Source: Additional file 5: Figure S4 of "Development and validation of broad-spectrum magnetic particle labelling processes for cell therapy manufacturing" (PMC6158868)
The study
The authors label several human cell types with iron-containing magnetic particles, in monolayer and in suspension, and test how labelling and a simulated cold-chain transport step affect the cells.

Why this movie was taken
It is part of the cold storage test on human iPS-derived cardiomyocytes. Confluent cultures were kept in HypoThermosol preservation solution at 4 °C for 24 h, then returned to warm medium. Three panels side by side, labelled in the frame: Unlabelled (left), 500 nm SiMAG (middle) and 1000 nm SiMAG (right); SiMAG is the magnetic particle, and the numbers are particle sizes. The view is greyscale; the methods describe bright-field imaging on an inverted microscope, so no fluorescent marker is shown. The particle dose, exact time after storage, frame interval and scale are not given for this movie. The panels may be separate recordings placed together; the area below them is blank.

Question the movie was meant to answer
After refrigerated storage, do the cardiomyocytes show contractile activity or not, and how do the unlabelled and particle-labelled cultures compare?

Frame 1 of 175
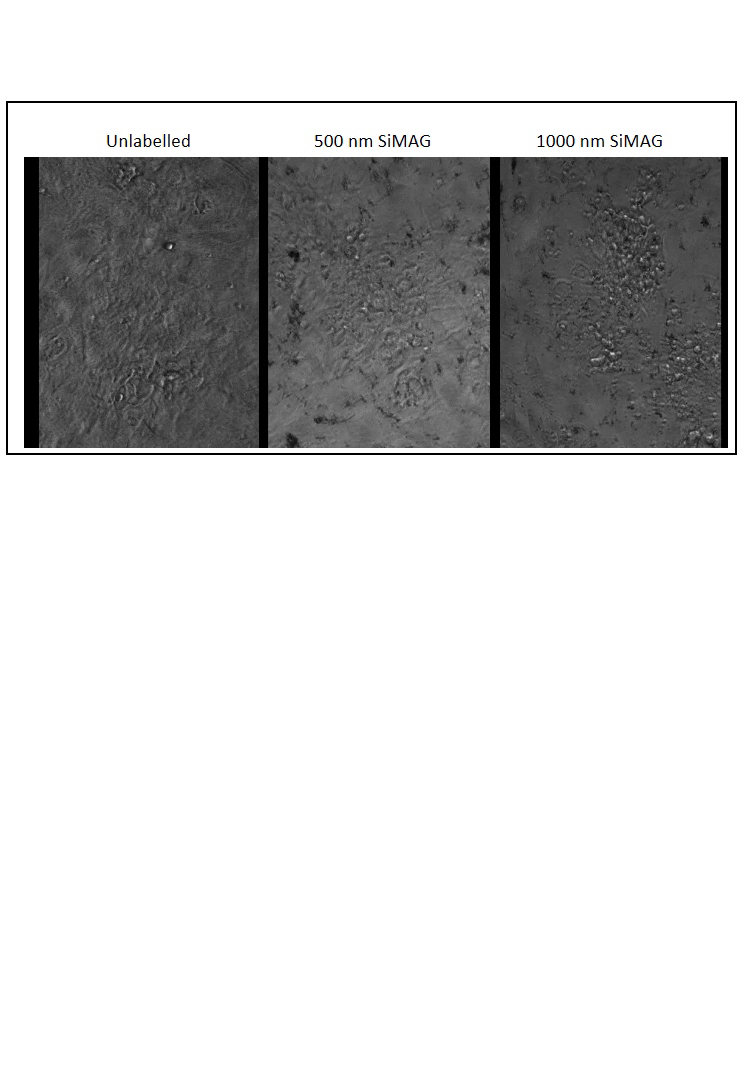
These are human iPS-derived cardiomyocytes, muscle cells that normally beat without a nerve supply. In such cultures, pacemaker currents and calcium cycling set off action potentials, calcium enters and triggers further release from the sarcoplasmic reticulum, and sarcomeres shorten. Gap junctions spread the signal so that a connected sheet pulls together. At 4 °C the Na⁺/K⁺ pump, the calcium pump SERCA and myosin all slow sharply; HypoThermosol is formulated to limit the resulting ion imbalance and swelling. Beating after rewarming therefore tests the whole chain: membrane potential, calcium handling, contractile apparatus and attachment, with or without a particle load.

All three cultures still have adherent cells after storage. The unlabelled cells form a nearly continuous, finely textured sheet with a few raised clusters. The 500 nm culture keeps a textured cell mass surrounded by flatter areas, with dark patches that are probably SiMAG aggregates on or inside cells. In the 1000 nm culture, rounded, refractile cells crowd into clumps between smoother regions, which could reflect cold or particle stress, or simply uneven plating and choice of field. Bright-field texture alone does not establish viability, and one still frame cannot show beating; that needs repeated, reversible displacement of the cells.

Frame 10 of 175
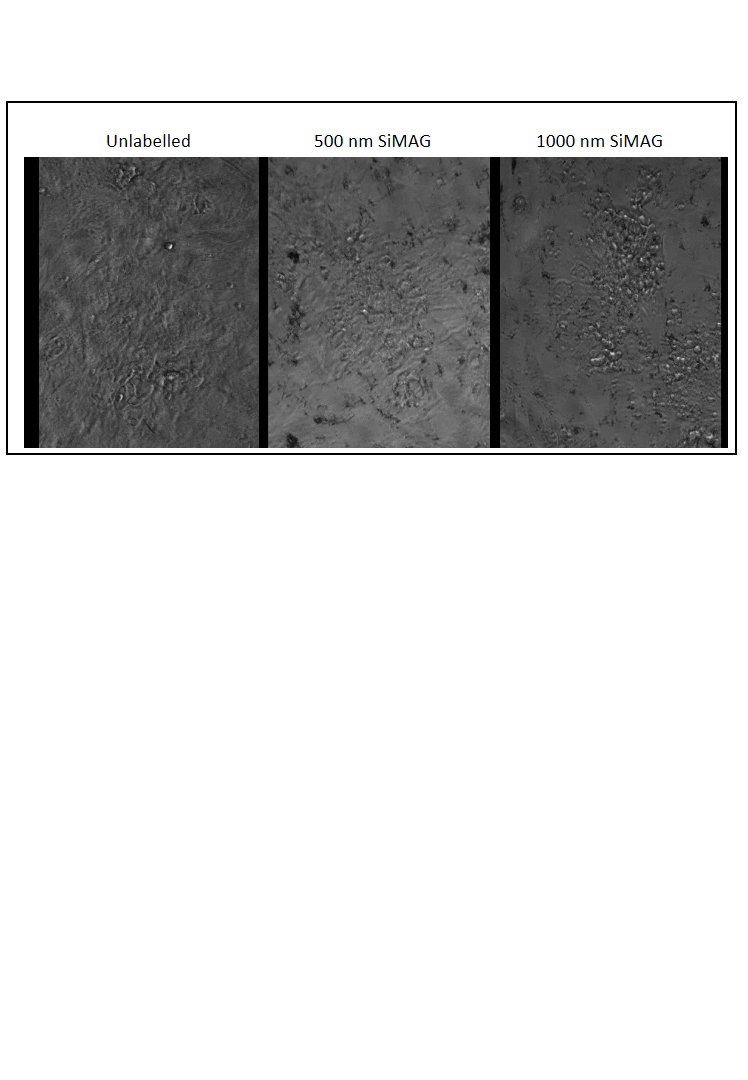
The cardiomyocyte mass in the 500 nm culture relaxes from a contraction that was already under way when the movie opened, the first evidence here that cells beside SiMAG particles can shorten after storage. After a still start, from about frame 6 the cells around the centre of the mass move outward by up to roughly 1.4% of the field's width, the rounded central outlines lose definition and a refractile point sharpens; by frame 10 the mass is at rest. Outward spread from the middle is what a released muscle does: SERCA and Na⁺/Ca²⁺ exchange clear cytosolic calcium, myosin lets go, and elastic tissue and attachments stretch the cells back. The SiMAG patches in and around the mass travel with the cells next to them, so these particles are probably attached to or inside the tissue. Displacement towards one direction would suggest drift, and a focus shift would not sort the motion around the mass in this way.

The unlabelled sheet and the 1000 nm clumps do not move. They may be between beats or quiescent, so this is not yet a labelling effect.

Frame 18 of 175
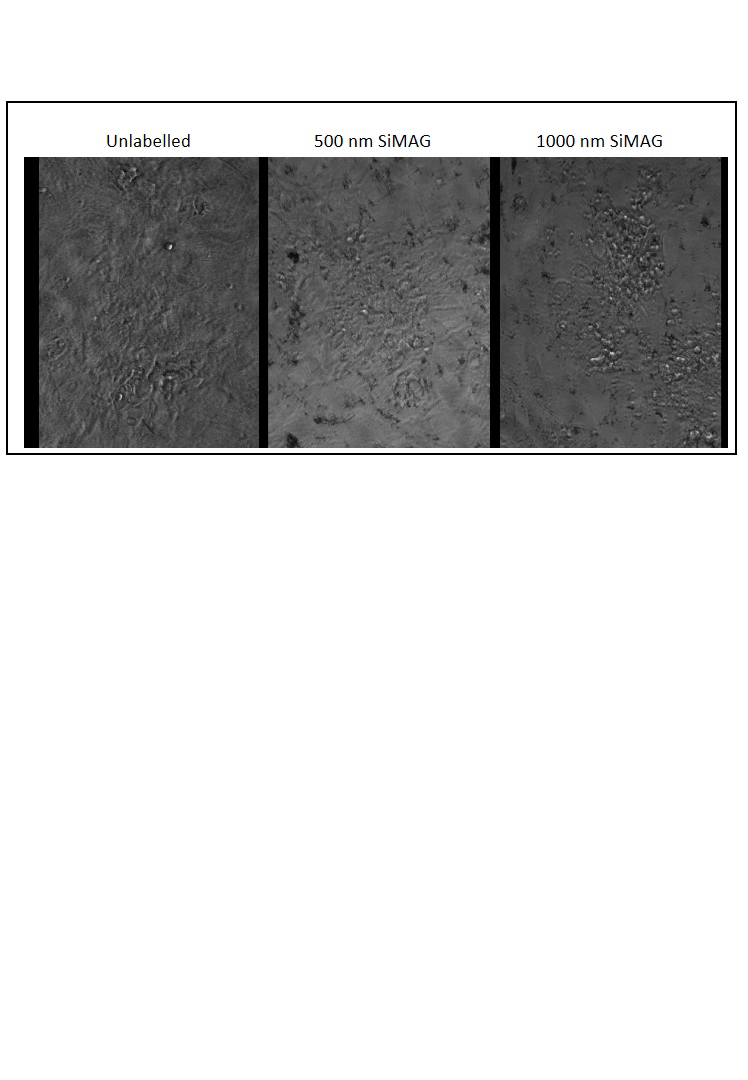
The unlabelled cardiomyocyte sheet starts to contract at frame 18, after lying still until then. Cells across most of the sheet shift together within a single image update, reaching about half of the displacement they would need for a large beat by the scale of the earlier 500 nm movement, so activation spreads faster than these frames can resolve. The likely sequence is a pacemaker-driven action potential passing through gap junctions, calcium release from the sarcoplasmic reticulum, and sarcomere shortening. The 1000 nm clumps also begin to move slightly at frame 18, a first hint that the most heavily clumped culture is contractile too. The two fields are separate cultures, so the shared moment is coincidence or the way the recordings were placed together.

The 500 nm mass stays at rest, with its outlines, refractile point and SiMAG patches in place. That is expected between beats, when SERCA and Na⁺/Ca²⁺ exchange hold cytosolic calcium low.

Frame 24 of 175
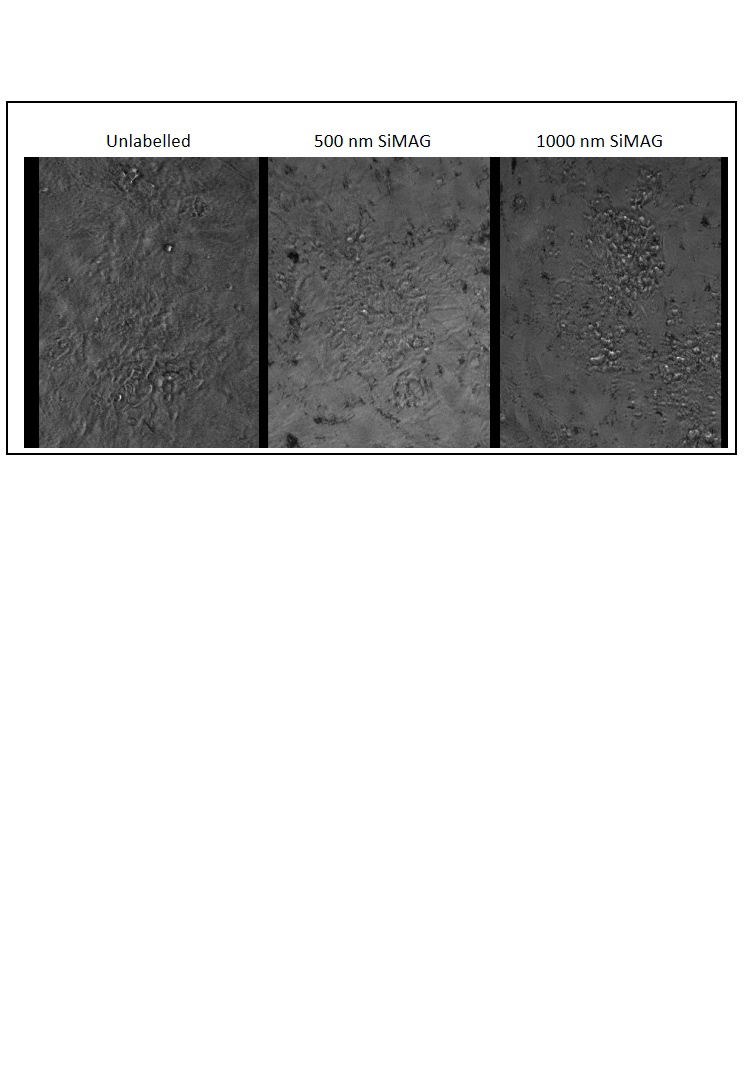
The unlabelled sheet and the 1000 nm culture both contract fully in this interval. In the unlabelled sheet the cells are near their final position by frame 20 and hold it to frame 24. They draw in towards several centres, including the upper cluster and the middle of the sheet, by up to about 2% of the field's width, and the refractile body is carried along by a little under 1%. Several inward-pulling centres fit an anchored, coupled sheet in which strong regions shorten and the tissue between them is stretched; in other iPS-cardiomyocyte sheets, spontaneous contraction likewise starts from multiple sites (PMC7511828).

In the 1000 nm culture the rounded cells of the upper clump move towards its interior by up to about 1% of the field's width, the lower clumps move in the same update, and the contraction peaks at frames 22-24 while the flat areas at the edges of the field stay still. This movement shows that cells in the 1000 nm clumps can shorten after storage. The distant clumps moving together are probably linked electrically through cells between them, although mechanical pulling could contribute.

The 500 nm mass remains at rest.

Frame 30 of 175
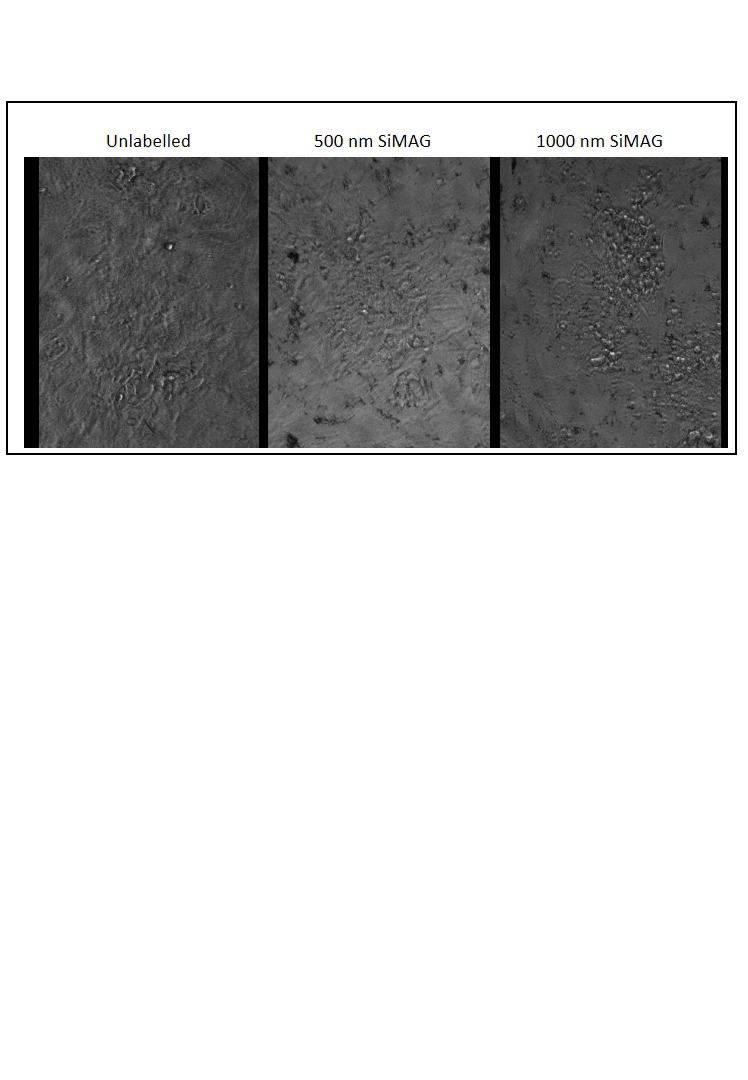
The unlabelled sheet and the 1000 nm clumps both relax, each completing a contraction-relaxation cycle. The unlabelled cells hold most of their shortening at frame 26, are about one third of the way back at frame 28, and have nearly regained their resting positions by frame 30. The 1000 nm clumps start back at frame 26 and are at rest by frame 30. Return to the starting arrangement is what distinguishes a beat from settling after rewarming: calcium is taken up by SERCA and extruded by Na⁺/Ca²⁺ exchange, myosin releases, and elastic attachments restore the tissue. A focus change is a poor explanation, because the cells were displaced inwards and came back in the plane of the dish.

The rise took about two to three image updates and the fall a similar number, so contraction and relaxation cannot be timed finely here. The 500 nm mass stays at rest after its earlier relaxation.

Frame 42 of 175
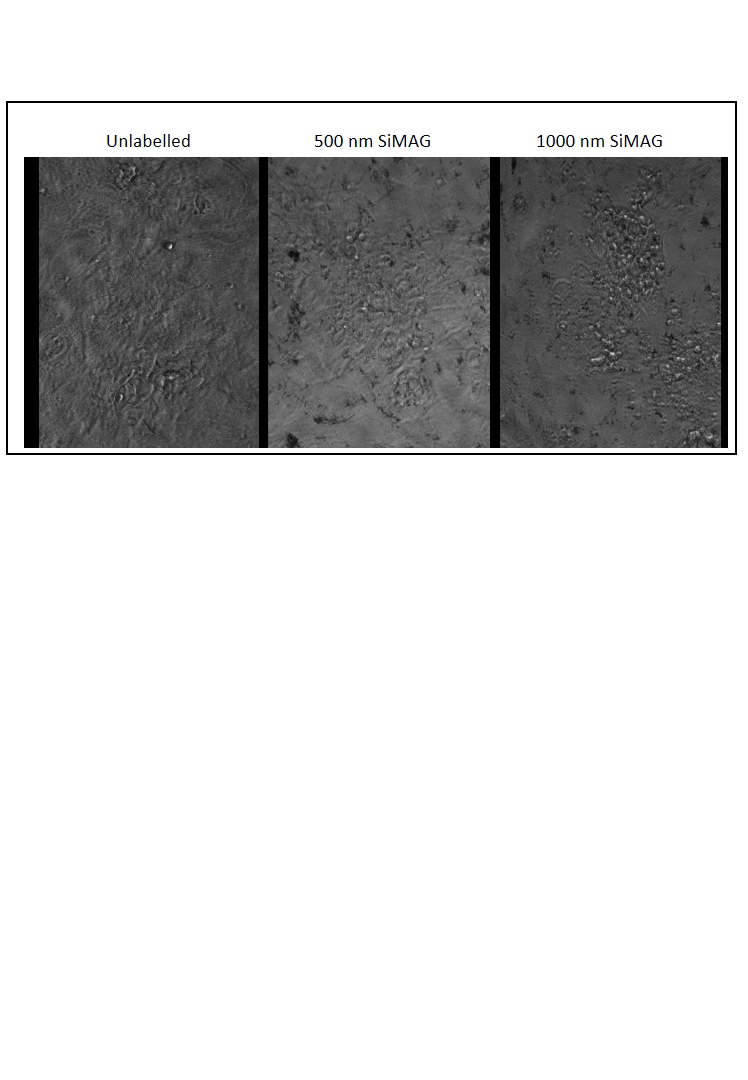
The cardiomyocyte mass in the 500 nm culture contracts, giving the first beat there whose onset is visible. Movement begins at frame 38, passes most of its range by frame 40 and is complete by frame 42. Cells around the mass are drawn towards its middle by up to about 1.7% of the field's width, and the rounded central outlines become more distinct as the cells bunch. This confirms that the distinct state is the shortened one and that the softening at the start of the movie was relaxation. The rosette-like cluster and the SiMAG patches are pulled inward with their neighbours, each by up to about 1% of the field's width, so particles ride on the contracting tissue. The likely cause is an action potential admitting calcium, further release from the sarcoplasmic reticulum and sarcomere shortening.

The unlabelled sheet finishes a small, slow tail of relaxation and then rests, and the 1000 nm clumps rest after their beat.

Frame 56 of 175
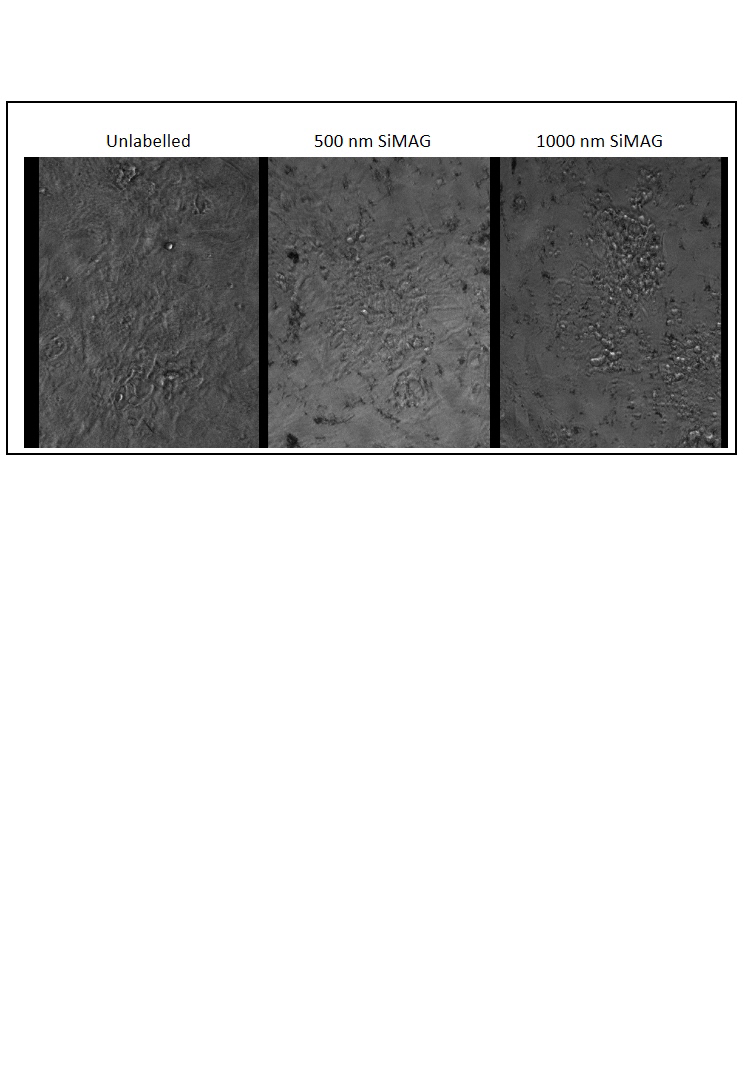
The 500 nm cardiomyocyte mass completes its beat. Shortening holds to about frame 47, falls by more than half at frame 48, and the mass is back in its resting arrangement by frame 50, where it stays through frame 56. The central outlines soften, the refractile point beside them stands out, and the SiMAG patches return outward with the cells. This is the same movement as at the start of the movie, so softening is relaxation: calcium is cleared, myosin releases and the stretched attachments restore the mass. The whole contraction, from onset to rest, lasts about 12 frames, against a resting phase that had already lasted about 28 before it.

The unlabelled sheet and the 1000 nm clumps rest throughout. Both have already shown a full beat, so this quiet is the pause between beats.

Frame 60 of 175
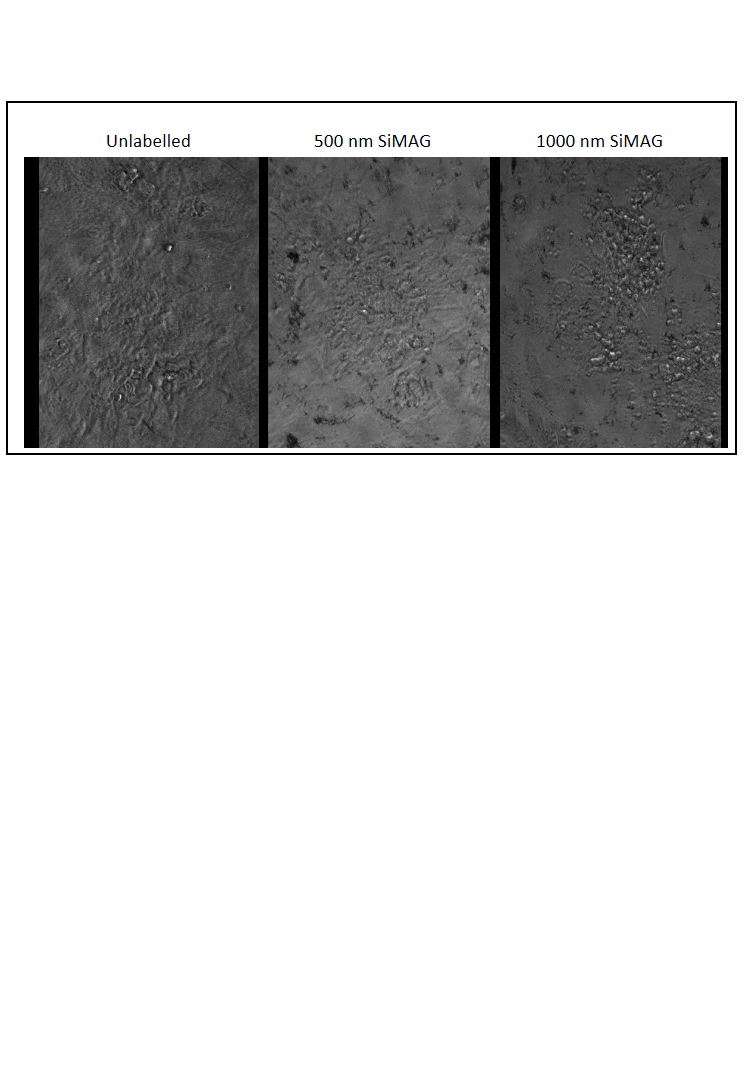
The unlabelled cardiomyocyte sheet contracts for a second time. It lies still until frame 57, has made about three quarters of its movement by frame 58, and is almost fully shortened at frame 60. The cells draw inward towards the same centres as before, with a nearly identical pattern of movement, and the refractile body is carried along slightly. The second onset comes about 40 frames after the first. A repeated pattern of that kind means the same cells are recruited by the same route: pacemaker depolarisation, spread through gap junctions, calcium release and shortening. Nearly all parts of the sheet move within one image update, so no wavefront can be followed.

The 500 nm mass and the 1000 nm clumps are at rest, each between beats.

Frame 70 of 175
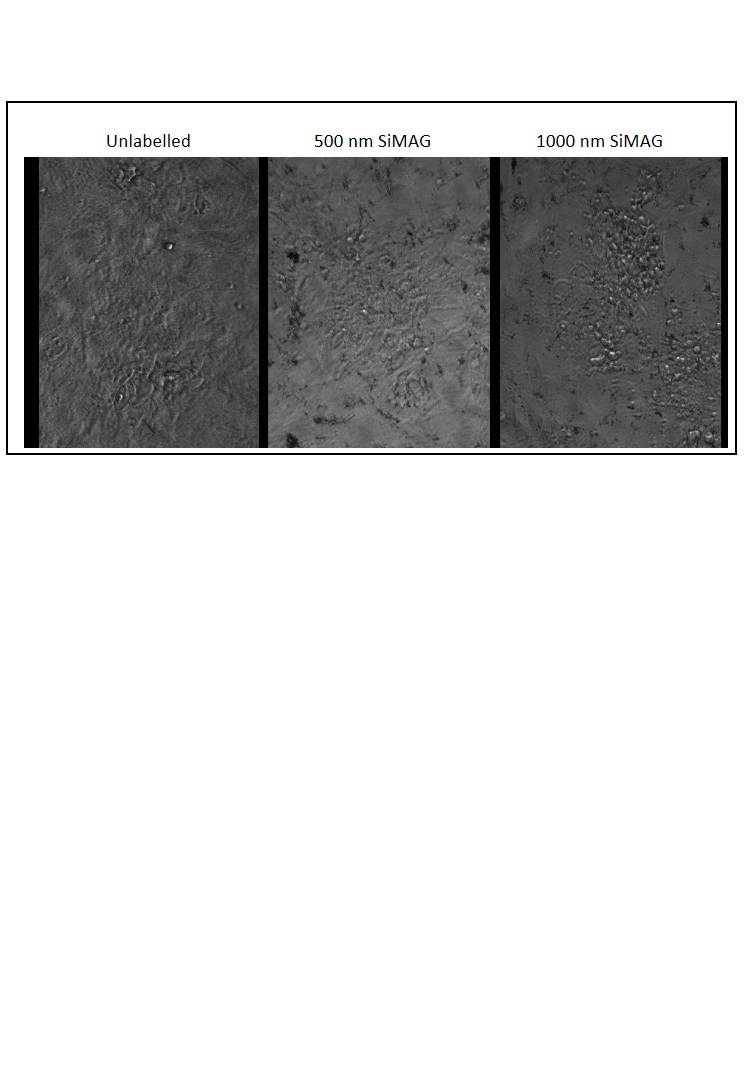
The 1000 nm culture beats again, and the unlabelled sheet relaxes. In the 1000 nm culture the clumps start to move at frame 62, peak at about frame 66 and are most of the way back by frame 70. The pattern of inward movement in the upper clump and the simultaneous movement of the lower clumps match their first beat, and the onset comes about 44 frames after it. Rhythmic contraction with the same geometry shows that these cells keep working pacemaking, calcium handling and attachment.

The unlabelled sheet holds its shortening to about frame 65, falls below half at frame 68 and is at rest by frame 70. It rested for nearly 30 frames between its two beats and was shortened for about 10, so the brief state is contraction and the long one is rest, as in slowly beating cardiomyocytes. SERCA and Na⁺/Ca²⁺ exchange lower calcium, and elastic attachments restore the sheet.

The 500 nm mass stays at rest.

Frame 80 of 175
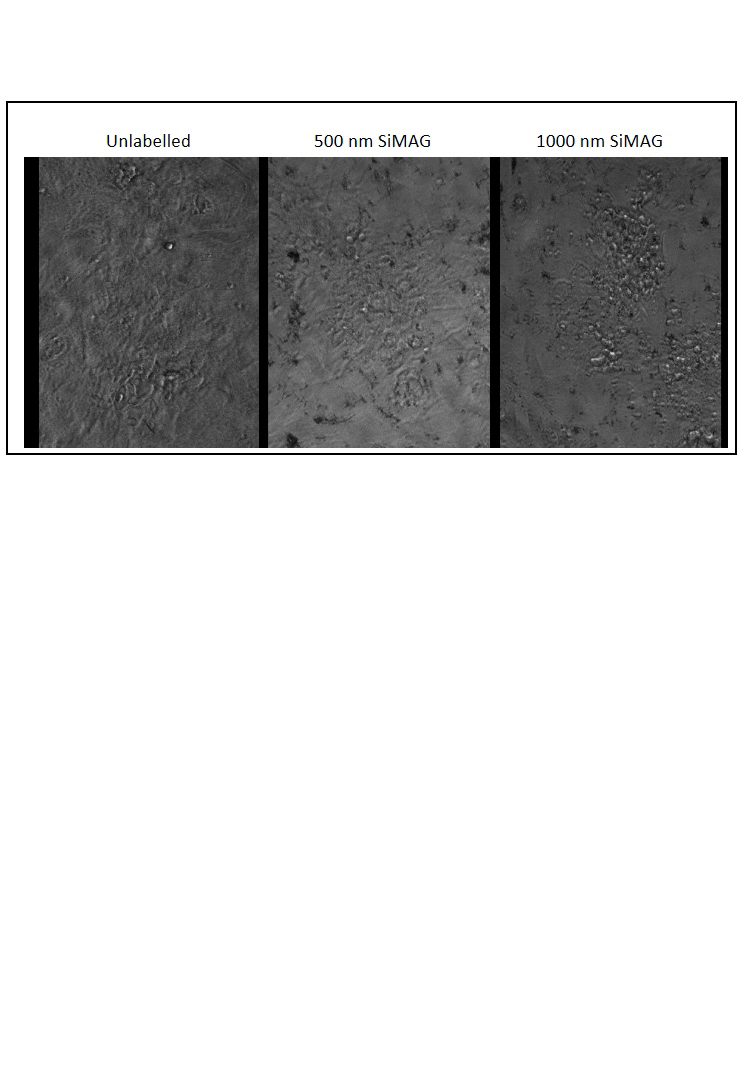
The 500 nm cardiomyocyte mass starts its next contraction at the end of this interval. It lies at rest through frame 79, then at frame 80 its cells and SiMAG patches have moved about 70% of the way inward, and the central outlines begin to bunch. The onset follows the one near frame 38 by about 42 frames, so the mass appears to be beating repeatedly. Calcium release and shortening again spread across the whole mass within one image update.

The 1000 nm clumps finish relaxing by about frame 72 and then rest. The unlabelled sheet is also at rest, presumably with low cytosolic calcium and myosin mostly detached, while pacemaker currents or calcium leak from the sarcoplasmic reticulum bring cells back towards threshold.

